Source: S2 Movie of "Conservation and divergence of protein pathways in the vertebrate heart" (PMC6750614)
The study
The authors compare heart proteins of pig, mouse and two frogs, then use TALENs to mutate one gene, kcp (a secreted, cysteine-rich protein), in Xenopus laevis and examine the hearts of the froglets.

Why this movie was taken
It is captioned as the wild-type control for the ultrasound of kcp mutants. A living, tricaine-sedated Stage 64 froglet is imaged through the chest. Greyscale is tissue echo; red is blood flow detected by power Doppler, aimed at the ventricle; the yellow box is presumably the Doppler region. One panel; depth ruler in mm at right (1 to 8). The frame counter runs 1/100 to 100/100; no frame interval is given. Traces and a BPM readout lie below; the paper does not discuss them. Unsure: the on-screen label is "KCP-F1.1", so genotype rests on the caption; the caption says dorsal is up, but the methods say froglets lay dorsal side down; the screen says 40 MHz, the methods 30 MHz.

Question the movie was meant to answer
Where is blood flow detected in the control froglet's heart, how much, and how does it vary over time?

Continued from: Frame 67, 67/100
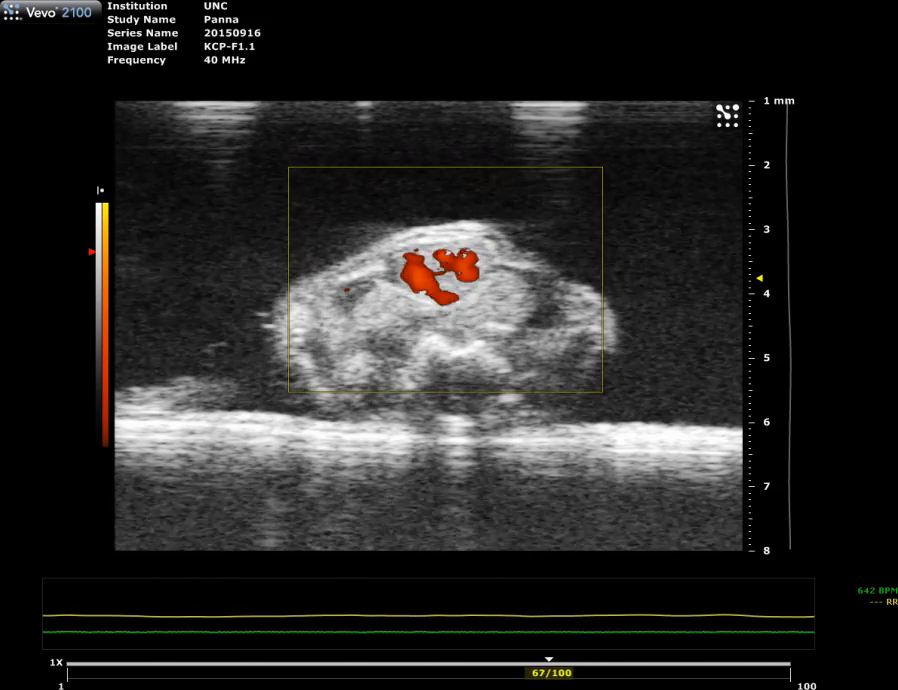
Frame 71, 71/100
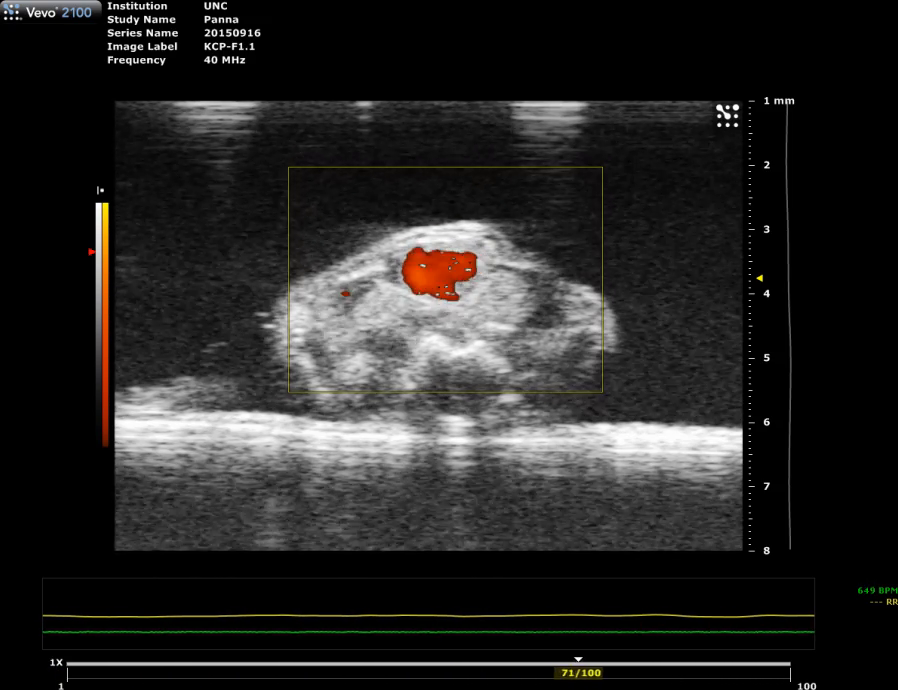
The heart refills for a third time, again in the order of lobe surge, central silence and return of flow. The crescent first frays while the opposite lobe shrinks further; within one frame flow then bridges the gap through the centre, and the notch toward the chest wall fills last. Signal strengthens slightly on the crescent's side as the mass becomes nearly solid. Blood entering the spongy ventricle from that side fits best, as a brief quiet phase gives way to filling, but direction is still hidden. The first refill took the same central route and also left a chest-wall notch until last; the second joined on the chest-wall side as well, so the route varies somewhat.

This refill comes about 17 frames after the second, which supports a beat near 17 frames, though the missing silence around frame 30 remains unexplained.

A small spot in the flank, beside a dark space, grows steadily while the chest wall stays free of signal. It may be a small vessel receiving a pulse, but local tissue motion is possible.

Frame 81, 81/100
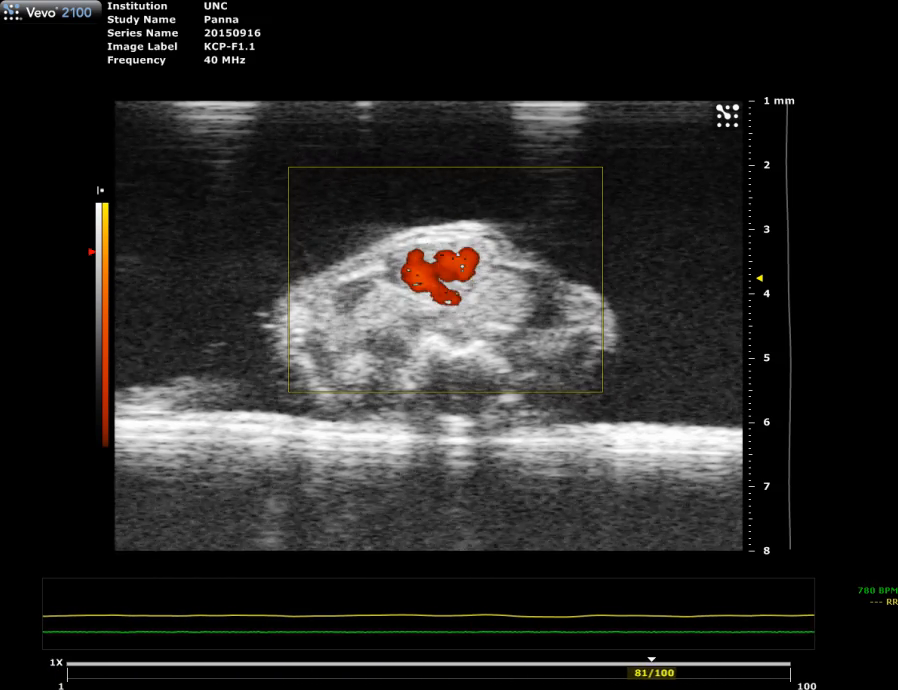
The heart moves from broad flow through a brief lull, then narrows its moving blood into branching streams. Flow first reaches further into the lobe opposite the crescent, with the flank spur returning at frames 72 to 76, as it did after the last refill. Small gaps then multiply and a slit opens between centre and lobe, only to close within about two frames. Similar slits or gaps came at frames 7 to 8, 24 to 28, near 39 to 42 and at 58 to 59. Those following a seen refill come about five to seven frames after it, so this is probably a recurring slowing within each cycle, perhaps between two pulses of filling, though dropout near the detection limit could also explain it.

After the slit closes, the bay beside the deep tip reopens and a notch cuts in from the chest wall. The lobe rounds up, joined to the crescent by a waist, with only a modest rise in signal. This resembles the shape before the last collapse and falls about when a 17-frame beat predicts another, but the centre has not yet gone silent.

The flank spot faded within a few frames, with only a faint return, so its vessel identity remains weak.

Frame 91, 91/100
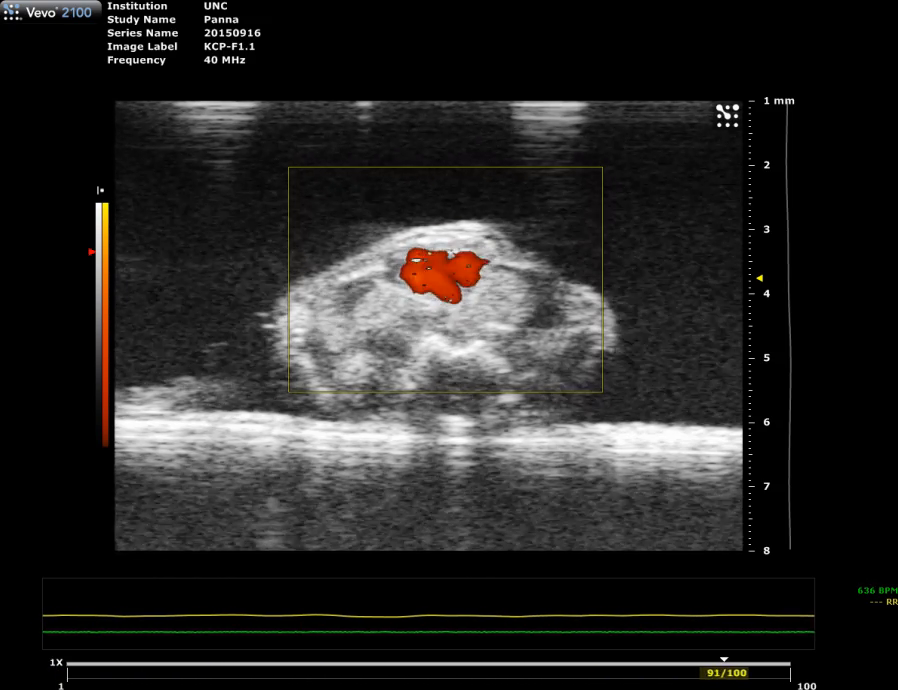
The heart goes through a fourth central silence and refill, as a 17-frame beat predicted. By frame 83 the waist between crescent and opposite lobe has thinned to a strand, and by frame 85 the lobe has shrunk to small, weak patches while the crescent keeps its flow to the deep tip. Blood then moves again through the centre by frame 86, the chest-wall notch grows shallow by frame 88, and signal strengthens on the crescent's side before evening out.

The first, third and fourth refills share this route, which fits blood spreading from the crescent into a filling ventricle, though direction remains hidden. The lobe rounded up and brightened only modestly beforehand, so a strong lobe surge is not a necessary prelude to each silence.

Three successive cycles now support a beat near 17 frames, but without a frame interval this gives no heart rate, and the missing silence in the low 30s remains unexplained. A small spur returns on the lobe's flank at frames 89 to 91, again just after a refill. Its repetition at one place suggests real blood reaching the edge of the lobe or an adjoining channel, though the images cannot identify it.

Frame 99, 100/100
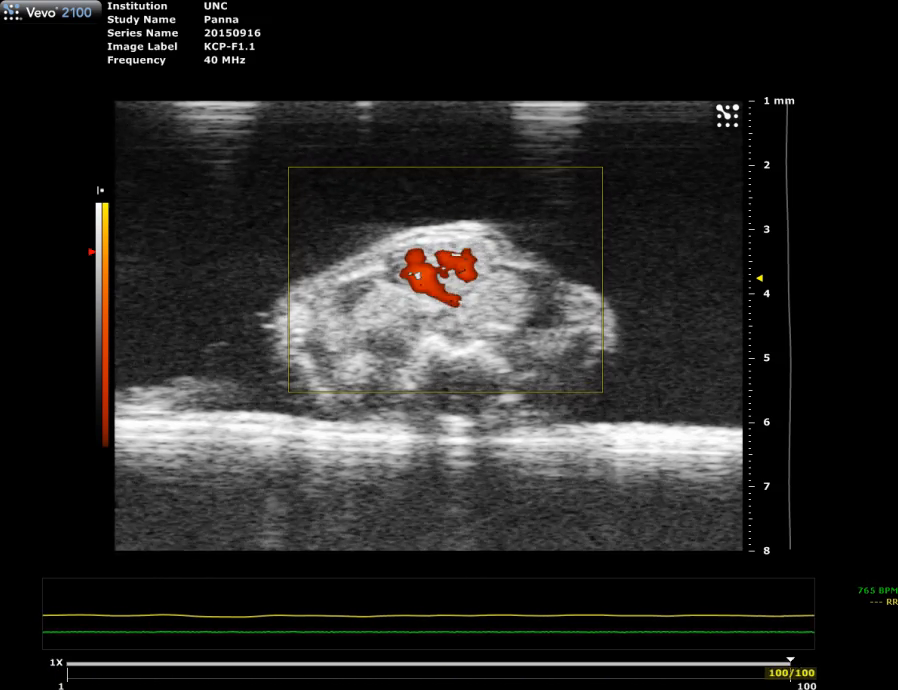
The heart enters a fifth partial silence as the recording ends, about 17 frames after the fourth. Refills have come 16 to 18 frames apart, apart from one gap of about 34, so the beat is best put near 17 frames. A slit beside the opposite lobe opens at frame 92 and closes by 95, much like the previous cycles' lulls and at the same delay after refilling, which supports a recurring slowing before the final pulse. By 96 flow is nearly solid and strongest from centre to crescent; gaps then scatter through it, and by 99 wide bays divide the lobe from the crescent, leaving a thin strand by 100. About a quarter of the flow area has gone by then, so this silence is probably still deepening. The crescent still carries blood to the deep tip.

Probably a pulse of ejection has passed and blood is slowing before refilling, but direction and valves remain unseen. Across the movie, consistent flow stays within this heart region, about 1.1 to 1.4 mm wide, and alternates between broad and divided. That is a pattern for comparison with mutants, not a measured heart rate or output.

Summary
The froglet's heart repeatedly sets blood moving through a connected region just beneath the chest wall. In Xenopus, two atria are known to fill one spongy ventricle, which ejects through the conus; this movie resolves neither valves nor chamber walls. Power Doppler shows moving blood without direction. Flow is notched at frame 1 and nearly solid by 4. It then divides near frames 15–17, 46–51, 64–68, 82–85 and 99–100, when blood between the crescent and opposite lobe drops below detection. After each of the first four silences, flow bridges the gap again, and is broad by about 21, 54, 71 and 89. The crescent keeps moving blood throughout, while the lobe surges strongly before the second and third silences and only modestly before the others. Refills come 16–18 frames apart, except for one gap of about 34, close to two beats. Flow stayed broad near 31–35, where that missing silence was expected. Filling spreading from the crescent, then ejection, is a plausible reading, but not demonstrated.

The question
The movie answers partly. Where: consistent flow lies in one heart region, about 3.2–4.2 mm on the depth scale and 1.1–1.4 mm wide; assigning it all to the ventricle rests on the authors' aim. Signals on chest wall and vertebrae (frames 28–31) are probably motion, and small spots elsewhere are brief. How much: flow is broadest at frame 44, and each completed silence removes about 37–44% of the preceding flow area; the last had removed about a quarter when recording stopped. Signal is not a volume or output. Over time: broad and divided states alternate about every 17 frames, but without a frame interval there is no heart rate. Two of the mutant movies pulse at a similar spacing, about 15 and 13 frames, but through different planes and also without a frame interval, so neither rate nor flow area can be compared. Wild-type status rests on the caption; a mutant movie carries a label from the same KCP-F1 series.

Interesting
1. Flow persists along the crescent while the centre falls silent (17, 49, 67, 85, 100). The crescent may be a separate chamber, or a path whose blood keeps moving longer. I am confident of the persistence, not its identity. Directional pulsed Doppler, followed by histology in the same plane, could test this.

2. One silence is missing near 31–35, yet the next refills return in step with the earlier ones. Signal crossed the otherwise quiet chest wall and spine at 28–31, and the strongest stream followed at 33–34. A breath or other movement may have masked the silence, or one beat may have been altered or dropped; the kept timing argues against a lasting change of rhythm. My confidence in the gap is high, in its cause low. A real ECG and respiration record could separate these.

3. A brief lull, with a slit or gaps that soon close, follows each seen refill by about five to seven frames (7–8, 24–28, 58–59, 75–77, 92–93), with a weaker one near 39–42. It could mark the interval between passive filling and atrial contraction. I am fairly confident that it recurs, not of its cause, because signal near the detection limit drops out easily. Simultaneous atrial and ventricular wall tracing with inflow Doppler could test it.

